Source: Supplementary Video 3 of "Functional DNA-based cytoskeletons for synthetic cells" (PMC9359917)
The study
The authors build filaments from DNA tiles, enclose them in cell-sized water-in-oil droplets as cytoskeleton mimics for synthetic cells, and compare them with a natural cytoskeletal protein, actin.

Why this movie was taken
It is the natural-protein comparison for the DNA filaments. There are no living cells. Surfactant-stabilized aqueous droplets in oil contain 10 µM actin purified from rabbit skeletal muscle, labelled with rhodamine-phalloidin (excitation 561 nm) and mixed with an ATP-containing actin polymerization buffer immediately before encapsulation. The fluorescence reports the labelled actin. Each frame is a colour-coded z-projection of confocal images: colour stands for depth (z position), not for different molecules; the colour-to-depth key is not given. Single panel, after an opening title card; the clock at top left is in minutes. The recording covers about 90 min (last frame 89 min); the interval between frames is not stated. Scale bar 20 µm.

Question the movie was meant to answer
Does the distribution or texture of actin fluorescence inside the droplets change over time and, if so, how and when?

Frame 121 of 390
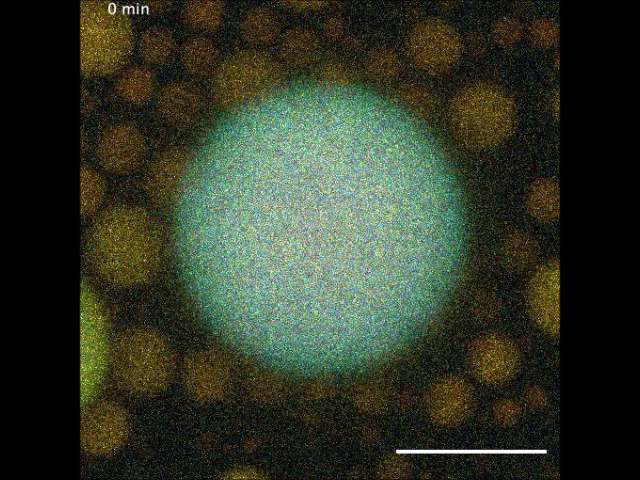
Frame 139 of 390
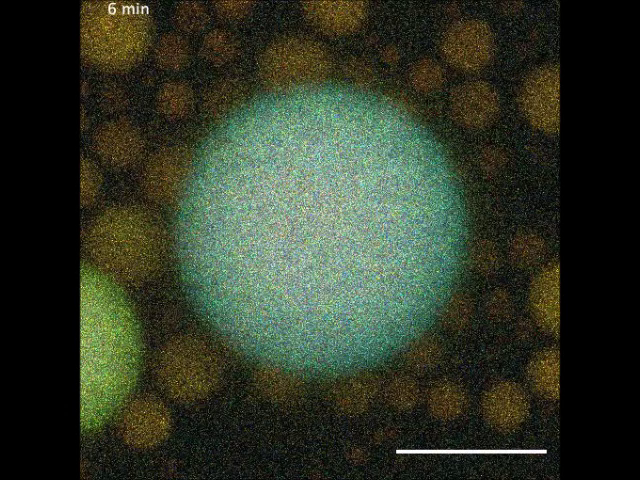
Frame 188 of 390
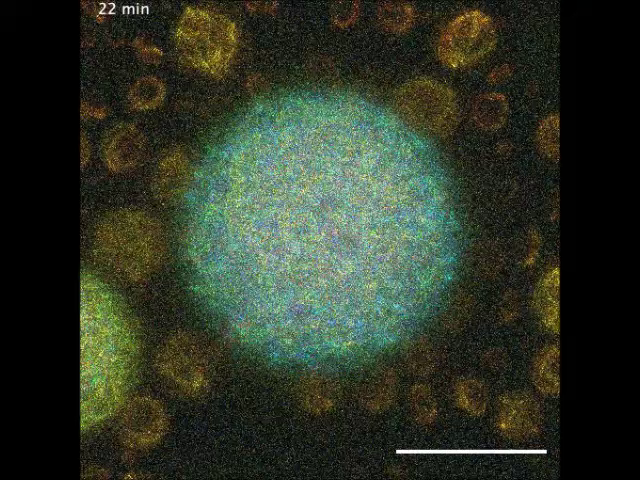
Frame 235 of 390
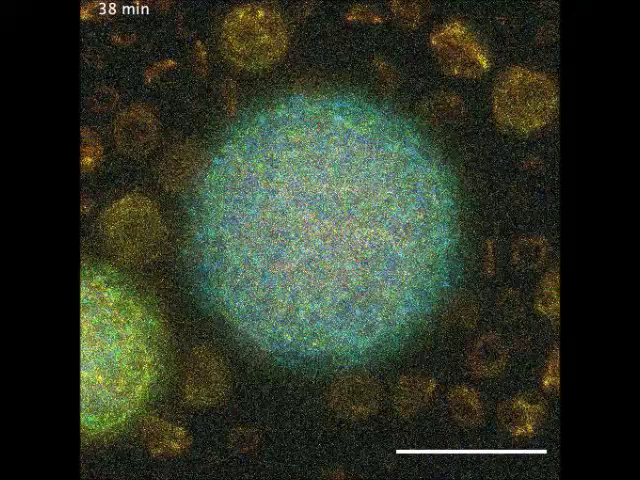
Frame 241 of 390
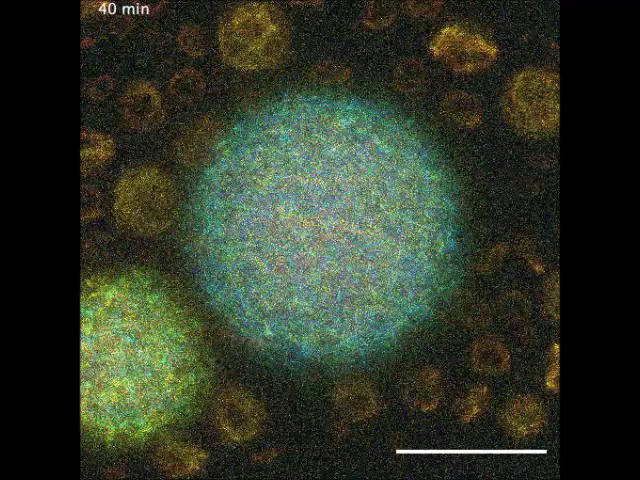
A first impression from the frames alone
Actin reorganization appears to cross the field with a delay of several minutes. Seen: actin is even in all droplets at 11 min. At 15 min droplets above and upper left of the central one already hold strands, rings or arcs, while most of those below and lower right are still even; several of these are structured by 18 min. Known: the mix was emulsified as one batch, and actin cannot cross the oil. Inference: independent stochastic nucleation should scatter onset times without regard to position, so spatial order would point to a shared external cue, such as a gradient in temperature, water loss, illumination or a small solute carried by oil or surfactant micelles. With so few droplets, chance could produce the same pattern.

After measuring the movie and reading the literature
Actin in upper droplets restructures minutes before lower ones
In this one recording, 11 of 13 droplets in the upper part of the view, against 2 of 11 in the lower part, had turned from an even actin haze to visible strands or rings by 16 minutes; this is unlikely to be chance, but the movie cannot show the cause.

What this movie cannot test comes first: it is one field, without a replicate, and the paper's four other movies show single droplets or already assembled DNA filaments. The cause of the pattern is therefore open.

Actin in these sealed droplets starts as an even haze and then gathers into strands, arcs and rings. The first reader thought droplets above the large central one changed first. Measured, they did. Each true image is about a minute apart. I followed 26 droplets and scored texture against each droplet's own early baseline. Of the 24 scorable, 11 of 13 upper droplets but 2 of 11 lower ones had changed by 16 minutes. Shuffling positions matched the spatial trend in about 0.7% of trials, and dropping any one droplet left this at or below 1.3%. A stricter half-rise definition gives 2.4% with all 24 droplets and 4.1% in the worst leave-one-out; it shows no significant difference by 14 minutes, and shortens the delay to about 2 minutes rather than 4.

The order is top to bottom; horizontal position did not matter. Size and drift do not account for it: small droplets alone repeat it, and speed predicts nothing once position is known. Depth is the most serious complication. Three droplets that look higher, or are pressed against large neighbours, started very late or not at all by 23 minutes. Depth colour predicts early-threshold onset about as well as position, but not half-rise onset once position is removed. Softer edges and weaker contrast in lower droplets may delay their detection, yet strongly textured droplets keep the order.

So neighbours among these 24 droplets probably do not start independently. That is what is seen. A shared external cue is inferred, and nothing shows movement. The central droplet changed in all its rim sectors within about two minutes, which speaks against a sharp front unless mixing inside averages it. One lower-right droplet started at 14 minutes. No shrinkage was resolved before onset, with a coarse measure. An ionic, water or solute route is plausible from other work: magnesium contracts actin networks and small molecules leak between fluorosurfactant droplets. Shared height or arrival history is equally open.

The paper tracks individual droplets, plots one actin trace and does not discuss position. I found no published equivalent. A wider field, a rotated chamber and a known sealed or open edge would decide it.

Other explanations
Depth or crowding, about 25% as main cause. For: depth colour correlates with onset (rho 0.59; 0.48 given y, p=0.017) at 3 SD; T, V and D look higher or abut large droplets. Against: given y it vanishes for half-rise onset (-0.04, n=20, which leaves out T and V) and is not significant with them (0.28, p=0.19), while y given depth stays 0.50-0.65; in the low-depth half y rho=0.67, n=12.
Focus or contrast bias, about 15%. For: wider edges go with later onset (0.46) and lower position (0.41); lower droplets reach weaker contrast (-0.42, p=0.07). Against: among 14 strong-contrast droplets rho=0.81; montage shows even lower droplets until 16-18 min.
Drift, about 10%. For: upper droplets move faster (speed vs y -0.57) and speed alone nearly predicts onset (-0.40, p=0.053). Against: nothing left once y is removed. Arrival of a different subpopulation is not excluded.
Chance, about 10-15%: p is 0.006-0.04 depending on definition, in one field with 24 droplets.
Heat or illumination: local heat should equalise over 64 um well within minutes and all rows are scanned alike (established knowledge); unlikely, untested.

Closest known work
Nearest opened: PMC8341456, actin networks contract as Mg2+ diffuses in from side channels. Same: actin reorganizing under a possible external ionic cue. Different: continuous network, imposed cue, no droplets. PMC6778136 (opened): small dyes pass between fluorosurfactant droplets; no actin. PMC9359917 (source, passages read and Fig. 3 viewed): same movie, no spatial analysis. Search openings only: PMC4556452 and PMC7147791, PMC6107623, PMC8478941: Mg bundling of actin, tubulin in an evaporating droplet, communicating Belousov-Zhabotinsky droplets, size-dependent actin in vesicles. Left as new: onset of visible actin structure ordered by position among separate droplets. Eight searches found no such report; they cover titles and abstracts only.

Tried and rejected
Automatic tracking, lost most droplets. Diagonal sweep: x rho 0.05 at 3 SD, 0.35, p=0.13 at half-rise. Sweep within the central droplet: absent. Shrinkage or brightening before onset: none resolved, but radius measured in 2 px steps with failures, so small water loss is not excluded. Drift speed, radius, brightness as sole causes: not supported. Saturation: about 0.1% of pixels per channel; no splice, only triple-shown frames. Long-term size of T: tracker jumped after 40 min, unusable. A check was a script error, rerun as a check.

